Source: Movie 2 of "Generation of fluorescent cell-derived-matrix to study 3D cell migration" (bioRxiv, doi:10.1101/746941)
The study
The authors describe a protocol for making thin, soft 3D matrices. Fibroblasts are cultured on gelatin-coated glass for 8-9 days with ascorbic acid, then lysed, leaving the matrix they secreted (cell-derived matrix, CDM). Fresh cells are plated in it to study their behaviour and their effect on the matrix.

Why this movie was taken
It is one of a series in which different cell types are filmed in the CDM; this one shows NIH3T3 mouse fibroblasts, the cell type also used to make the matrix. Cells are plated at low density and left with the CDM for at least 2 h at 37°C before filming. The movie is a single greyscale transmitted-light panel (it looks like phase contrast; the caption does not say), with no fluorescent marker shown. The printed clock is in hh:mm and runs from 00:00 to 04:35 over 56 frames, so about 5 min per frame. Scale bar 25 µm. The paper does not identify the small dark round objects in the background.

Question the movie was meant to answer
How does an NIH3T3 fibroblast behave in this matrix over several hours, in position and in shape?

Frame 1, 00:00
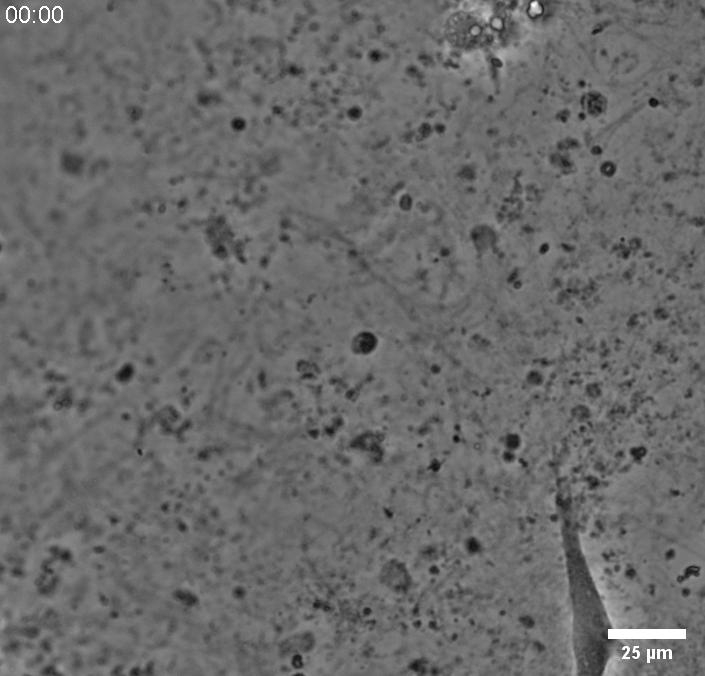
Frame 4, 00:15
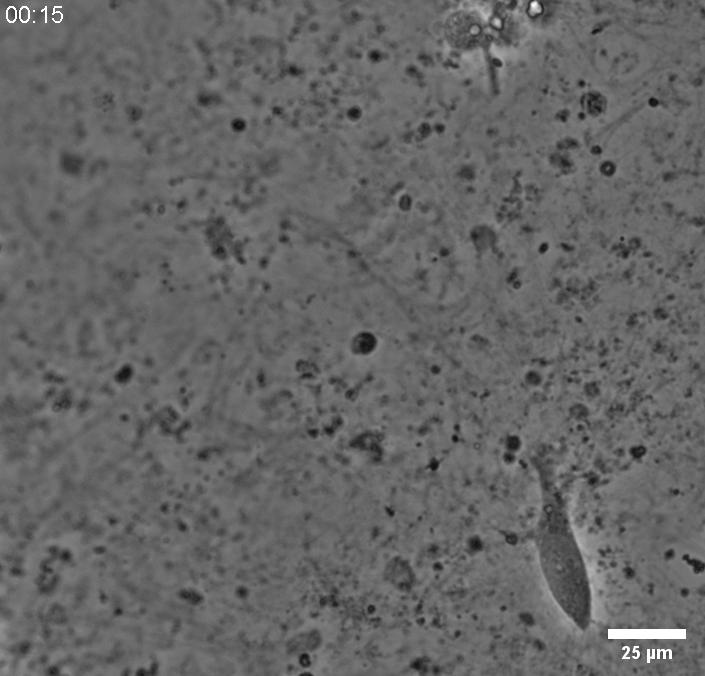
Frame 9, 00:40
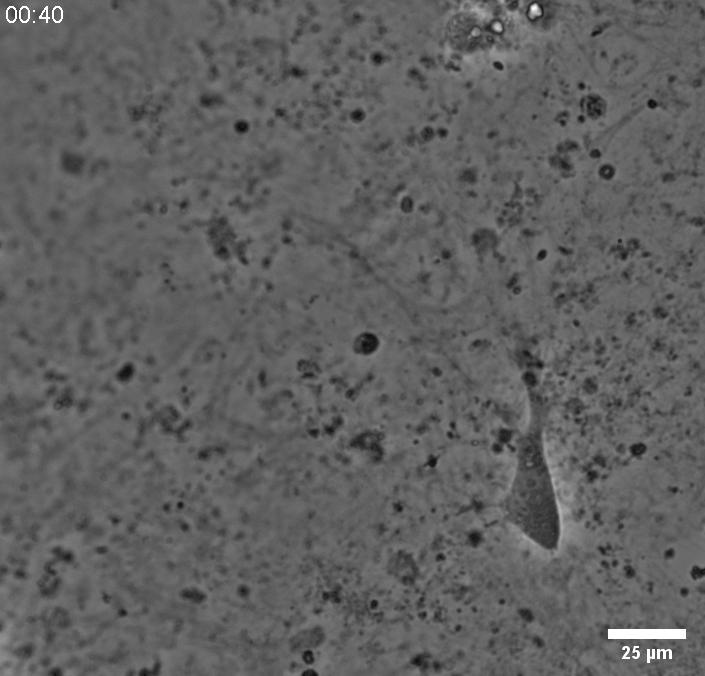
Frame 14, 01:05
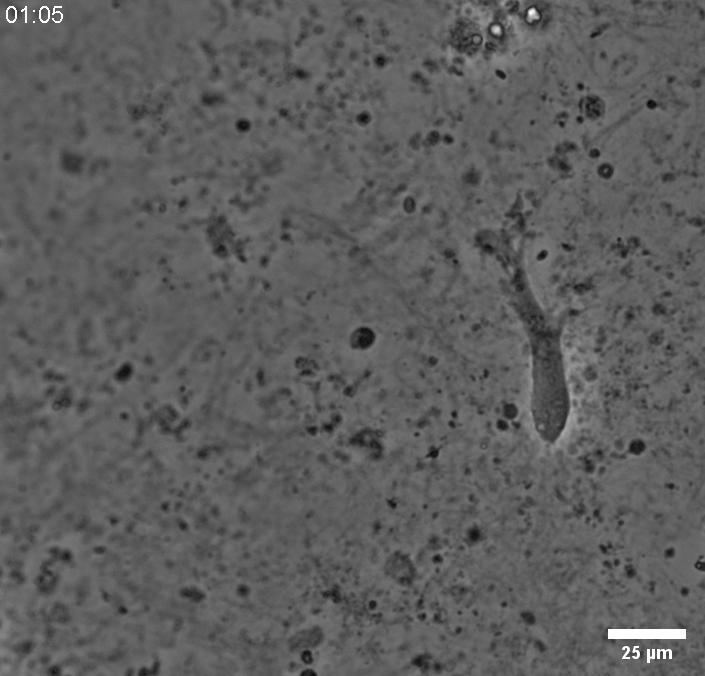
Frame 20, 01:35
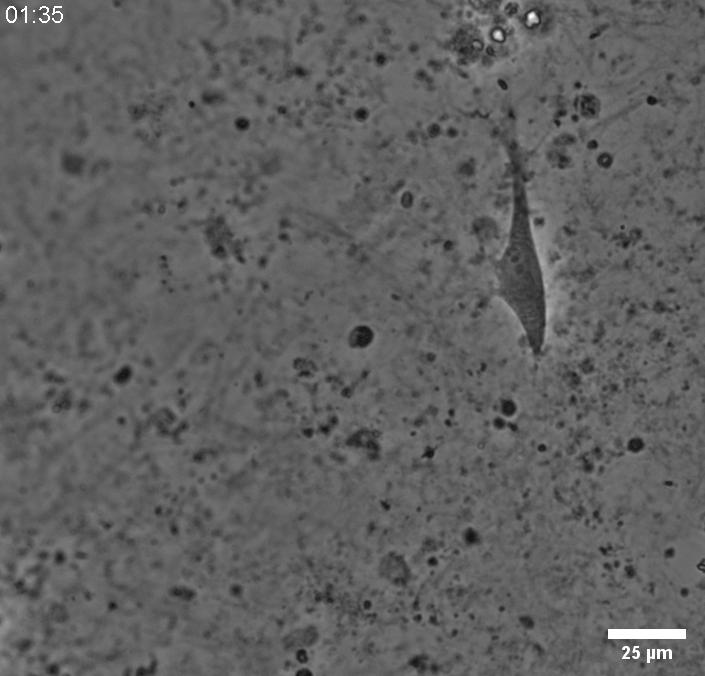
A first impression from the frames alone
The same matrix markers move back toward the approaching cell, then forward after it passes. Seen: the triplet shifts about 3 µm toward the approaching cell by about 01:05-01:15. It then moves roughly 5-6 µm the other way, along the direction of travel, by about 02:10 when the cell has passed. The single round body and oval body show a similar but smaller swing, even though they lie tens of µm from the cell. Inference: a change of sign in one marker as the cell goes by is what a contractile dipole would produce, with matrix ahead pulled rearward and matrix behind pulled forward. It is stronger evidence of long-range traction through a connected matrix than the one-way shifts in the notes. Distances are estimated by eye from the contact sheets, and slow field drift adds uncertainty.

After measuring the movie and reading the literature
Matrix is pulled back, then forward, past a cell
In one movie of a mouse fibroblast crawling through a soft cell-made matrix, about two thirds of the tracked points lying ahead of it (21 of 31) were first drawn about 1 µm back toward the cell and then carried about 5 µm forward as it passed, and about three quarters of the forward shift was still there at the end.

The first reader saw markers move back toward an approaching fibroblast and then forward after it passed. In this one cell and one movie, the reversal exists, but two of the three named bodies do not show it as described. The triplet is already about 10 µm forward when the reader has it 3 µm back, and the round body is essentially one-way. Only the oval, 1.2 µm back and 2.8 µm forward, fits.

No force, drug or cell-removal data exist, so the cause is inferred. What is seen is this. Of markers that start ahead of the cell, 21 of 31 move more than 0.5 µm each way, or 17 of 31 with no drift correction. At 0.8 µm the count is 15 of 31, against 0 of 71 in the left controls. Among the reversers, the change of sign follows arrival of the cell tip (Spearman 0.89, median lag one frame), although 5 of 21 cross early. Taking the last frames as reference leaves 22 of 31 reversing. Markers beside or behind the cell mostly do not reverse (12 of 51).

Other movies support this weakly. In Movie 8, 34 of 168 fibronectin patches reverse, mostly in two adjacent rows (16 of 16 and 8 of 15). REF52 markers show pull and release, with almost no overshoot about the final state. Lymphocytes give 0 of 180 along y and 2 of 180 along x. The MEF movie was not tested for reversal.

An inward-pulling cell moving through connected matrix explains the sign change, and this is known. The source paper's Fig. 7b shows matrix converging on a cell, and its Discussion describes front and back contractions. The same group's eLife paper shows contraction-extension regions moving with the cell. Opposite front and rear fibre motion is published in collagen.

A simple elastic dipole fits poorly. The swing is 0.8 µm back and 5.0 µm forward. The rearward pull ahead hardly decays, at 0.4-1.3 µm over 20-120 µm from the tip. All 57 right-half markers end more than 1 µm forward, keeping a median 74% of the peak. The shift is largest at the path. The paper reports no matrix modification after passage, and the eLife paper an unchanged network at 24 h.

This remainder may be plastic transport, as in collagen and fibrin, or release of a pull already present in the first frame. My argument against preload failed when tested, so preload is at least as likely. Something beyond the lower-left edge also appears to pull. Images before the cell arrived and after its removal would decide.

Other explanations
(a) Rigid stage drift: rejected, about 1%. Regions move in opposite directions at once, and 17 of 31 markers ahead reverse with no correction.
(b) Focus change, halo or template drag: about 3%. Brightness falls from 106 to 88 early, but reversing tracks pass a forward-backward check and crops show the motion. Motion in z is untested.
(c) Contact dragging of debris: plausible for part of the triplet's 11 µm, as a protrusion touches it; it does not explain markers 25-50 µm to the side.
(d) Off-field cells: arrows point to the lower-left edge from about frame 18. About 6% as the main cause; timing locked to tip arrival argues against it, the flat rearward pull ahead argues for some contribution.
(e) For the residual: preload already present in the first frame, about 50%. My earlier argument that a flat preload would be unusual fails: the measured rearward pull ahead is itself flat from 20 to 120 µm. Against preload: it would need to be 3-4 µm, while the observed added pull is 0.4-1.3 µm. Plastic or slipped matrix: about 30%. Slow recovery, an off-field cell or the still-present cell: about 20%.

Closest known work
Nearest: PMC9395190 (Godeau 2022, eLife; opened). Same group, matrix and cell type; contraction-extension regions on both sides of the nucleus move with migrating cells, also seen in REF52 and MEF. Differs: step-to-step divergence rather than the history of fixed markers. It reports no optical-tweezer hysteresis and an unchanged network at 24 h. What is left as new is only the fixed-marker history and the unrecovered shift in one movie.
PMC9098560 (opened): cancer cells in collagen; fibres move in opposite directions at front and rear of one T24 cell, visible to 50 µm. Differs in cell, gel and single 10 min intervals.
PMC6414652 (opened): NIH3T3 in synthetic fibres; fibre recruitment, then recoil.
PMC6472805 (opened) and PMC5635002 (opened): irreversible cell-driven displacement in collagen or fibrin; not a fibroblast passing through cell-derived matrix.
PMC6478854 (abstract only): far-reaching fibroblast deformation fields in collagen.

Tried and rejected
Rigid drift: three references, reversal survives. Choice of rest state: end reference, 22 of 31 still reverse. My first argument against preload (implied profile too flat) was tested and withdrawn. Body at (247,544): track correlation fell to 0.36 with a gap, numbers not used, though crops show it go down then up. Nearest-track lookup in a check for 'oval' and '544,247' returned neighbours; the oval is from checks. Decay with distance from the cell at fixed frames: partly flat by frame 27 (4.9 µm near, 2.4 µm at 140 µm), mixed with residual and lower-left motion, so no model was fitted. 'Too noisy to track' for the MEF movie was wrong (106 of 126 patches tracked), but reversal there remains untested. HeLa not opened.

